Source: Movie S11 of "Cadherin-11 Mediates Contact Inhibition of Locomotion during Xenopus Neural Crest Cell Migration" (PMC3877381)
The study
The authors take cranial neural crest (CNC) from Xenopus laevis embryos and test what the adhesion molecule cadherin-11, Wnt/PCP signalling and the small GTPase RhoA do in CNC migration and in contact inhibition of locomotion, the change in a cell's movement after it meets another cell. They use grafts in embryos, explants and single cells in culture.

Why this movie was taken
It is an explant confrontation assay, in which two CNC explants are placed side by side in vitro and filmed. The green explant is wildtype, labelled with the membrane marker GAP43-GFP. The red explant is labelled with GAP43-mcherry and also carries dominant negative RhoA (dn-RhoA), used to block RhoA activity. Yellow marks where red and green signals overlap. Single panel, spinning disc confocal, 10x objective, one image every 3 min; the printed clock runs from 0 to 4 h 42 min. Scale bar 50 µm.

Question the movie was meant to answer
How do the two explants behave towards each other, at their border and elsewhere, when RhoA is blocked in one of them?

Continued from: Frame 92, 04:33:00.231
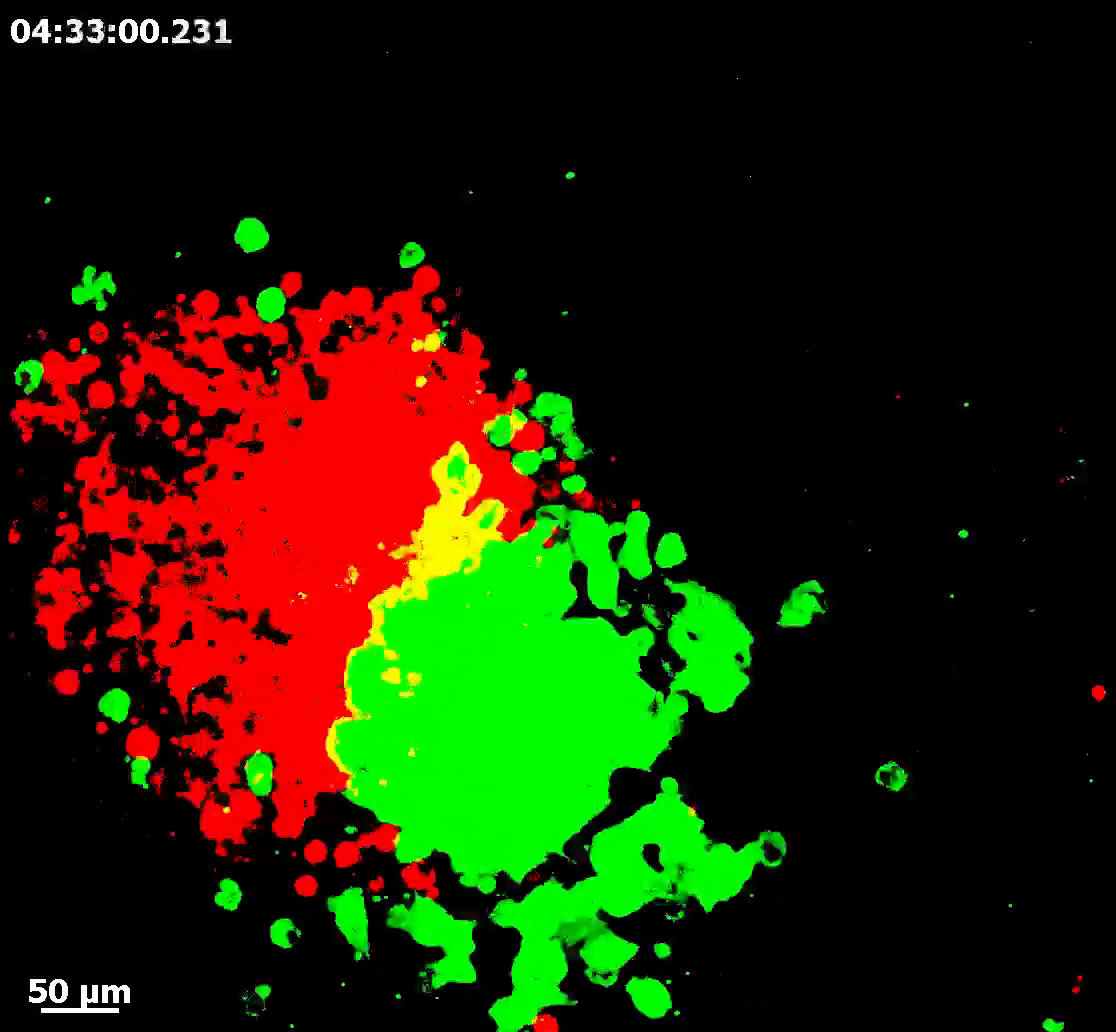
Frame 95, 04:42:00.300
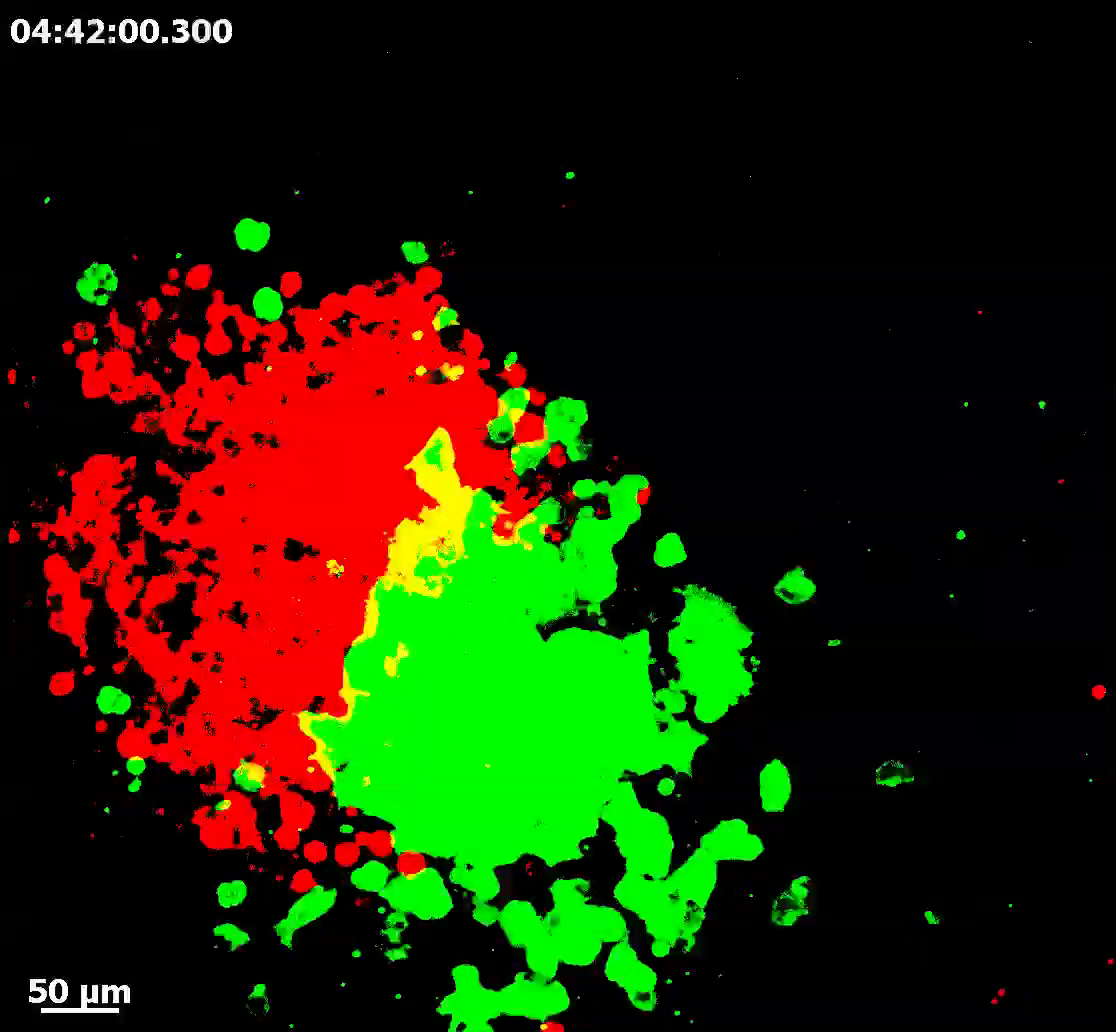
The wildtype explant trades cohesion for dispersal at its lower outer side. The fused cluster splits from the lobe by 04:36, touches the core by 04:39, then breaks into elongated cells and fragments. One cell moves about 40 µm away by 04:39, then stalls, and the arm tip detaches within the next 3 min. The flank cell reaches toward the nearby cluster, apparently touches it at 04:39, then rounds and parts, as contact inhibition would predict.

At the border, the wildtype front forms a corner about 15-20 µm farther into the dn-RhoA side, while the upper overlap patch and ringed cell persist. Blocking RhoA in one partner thus accompanies local interlocking and displacement, not wholesale mixing. In the paper's wildtype-wildtype pair, overlap at the same clock covers a similar share of the explants, about 5%, and that border shifts too, so neither feature alone shows failed contact inhibition.

The dn-RhoA far flank opens larger clefts, and its upper far corner loses some 40 µm of coverage by withdrawal or cell loss. Gaps now take up about 12% of the sheet, against about 2% in either compact wildtype stage of that comparison pair's mCherry explant, so loosening is what sets these cells apart. They stay mostly rounded, probably lacking the adhesion and polarity needed to spread or disperse.

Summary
Cranial neural crest cells migrate by balancing adhesion, traction and repulsion. In other work, contact activates RhoA, collapses local protrusions and directs new ones toward free space. Here, two compact explants begin with a sharp border about 7-10 µm wide (00:00). The wildtype explant spreads mainly from its free edges. Its lower lobe splits off by 02:15, and its outer flank peels away around 02:51-03:24. Cells and clusters then repeatedly separate and reconnect until 04:42.

The dn-RhoA explant rounds up and shifts shape at first, then loosens. Gaps stay near 2% of its sheet until about 02:30, reach 5-8% by 03:06-03:18 and about 12% after 04:24, but many cells stay rounded and few disperse far. Some contractility and adhesion probably persist early on.

The border overlap widens to about 25 µm on average and 40-50 µm at most around 02:42, then becomes patchy. From 01:48 to 04:42 the wildtype front moves roughly 65-90 µm into ground previously held by dn-RhoA cells, largely as a coherent sheet.

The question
The movie answers this partly. At the border, the explants do not keep a stable, narrow boundary: overlap widens and interlocks (02:42, 03:24), and patches remain at 04:42. Yet the paper's wildtype-wildtype pair, filmed the same way, also widens its border. There the overlap band averages about 10-17 µm between 02:15 and 03:45, against 20-25 µm here, and overlap covers about 5% of the explants in both movies in the last hour. The effect of blocking RhoA at the border is therefore modest in this pair, and far from the mixing seen with Dsh(DEP)+, where overlap is already 8% at the start and near 17% by about 3.5 h. Most cells stay with their own population, and much of the late advance looks like displacement or overriding.

The clearer difference lies elsewhere. dn-RhoA cells loosen into a gapped sheet (03:24 onward), whereas the wildtype mCherry explant of the comparison pair keeps about 2% gaps. Loosening is compatible with reduced Rho signalling, which lowers membrane N-cadherin in avian trunk crest [PMC2577655]. The wildtype partner here spreads and disperses (01:48, 04:12, 04:42), more than the wildtype explants of that pair, so its break-up may be particular to this explant.

A single pair per condition, saturated signal and unresolved depth prevent a firm conclusion about invasion or about RhoA as its cause.

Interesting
1. The wildtype front advances without a matching dn-RhoA advance. Blocking RhoA might make a sheet easier to push or override, but in the wildtype-wildtype pair one explant likewise takes over ground from the other, about a third of the partner's starting area against nearly half here. I am confident of the shift, not of its cause. Z-stacks, traction microscopy, swapped labels and replicate pairs would test it.

2. Wildtype connections break and reform within minutes (02:15, 04:15-04:42), and detached cells sometimes return. Repulsion may compete with adhesion or with C3a co-attraction, which brings Xenopus crest cells back to nearby clusters [PMC3272547]. The events are clear, the mechanism speculative. Blocking C3a receptor or cadherins and tracking returns would separate these.

3. Rounded GFP-positive cells accumulate around the dn-RhoA explant far from the border, one by 00:36 and several between 01:54 and 02:21. They appear full-sized between images and jump 30-40 µm, so most are probably loose cells that settled or were carried along. One speck is different: it appears deep inside the sheet at 03:27, enlarges, and leaves at the far flank. Another cell near the upper border stays ringed by overlap, which could mean enclosure or layering. Confidence in crossing is low. Photoconverting border cells, nuclear labels and 3D tracking would establish their origin and position.

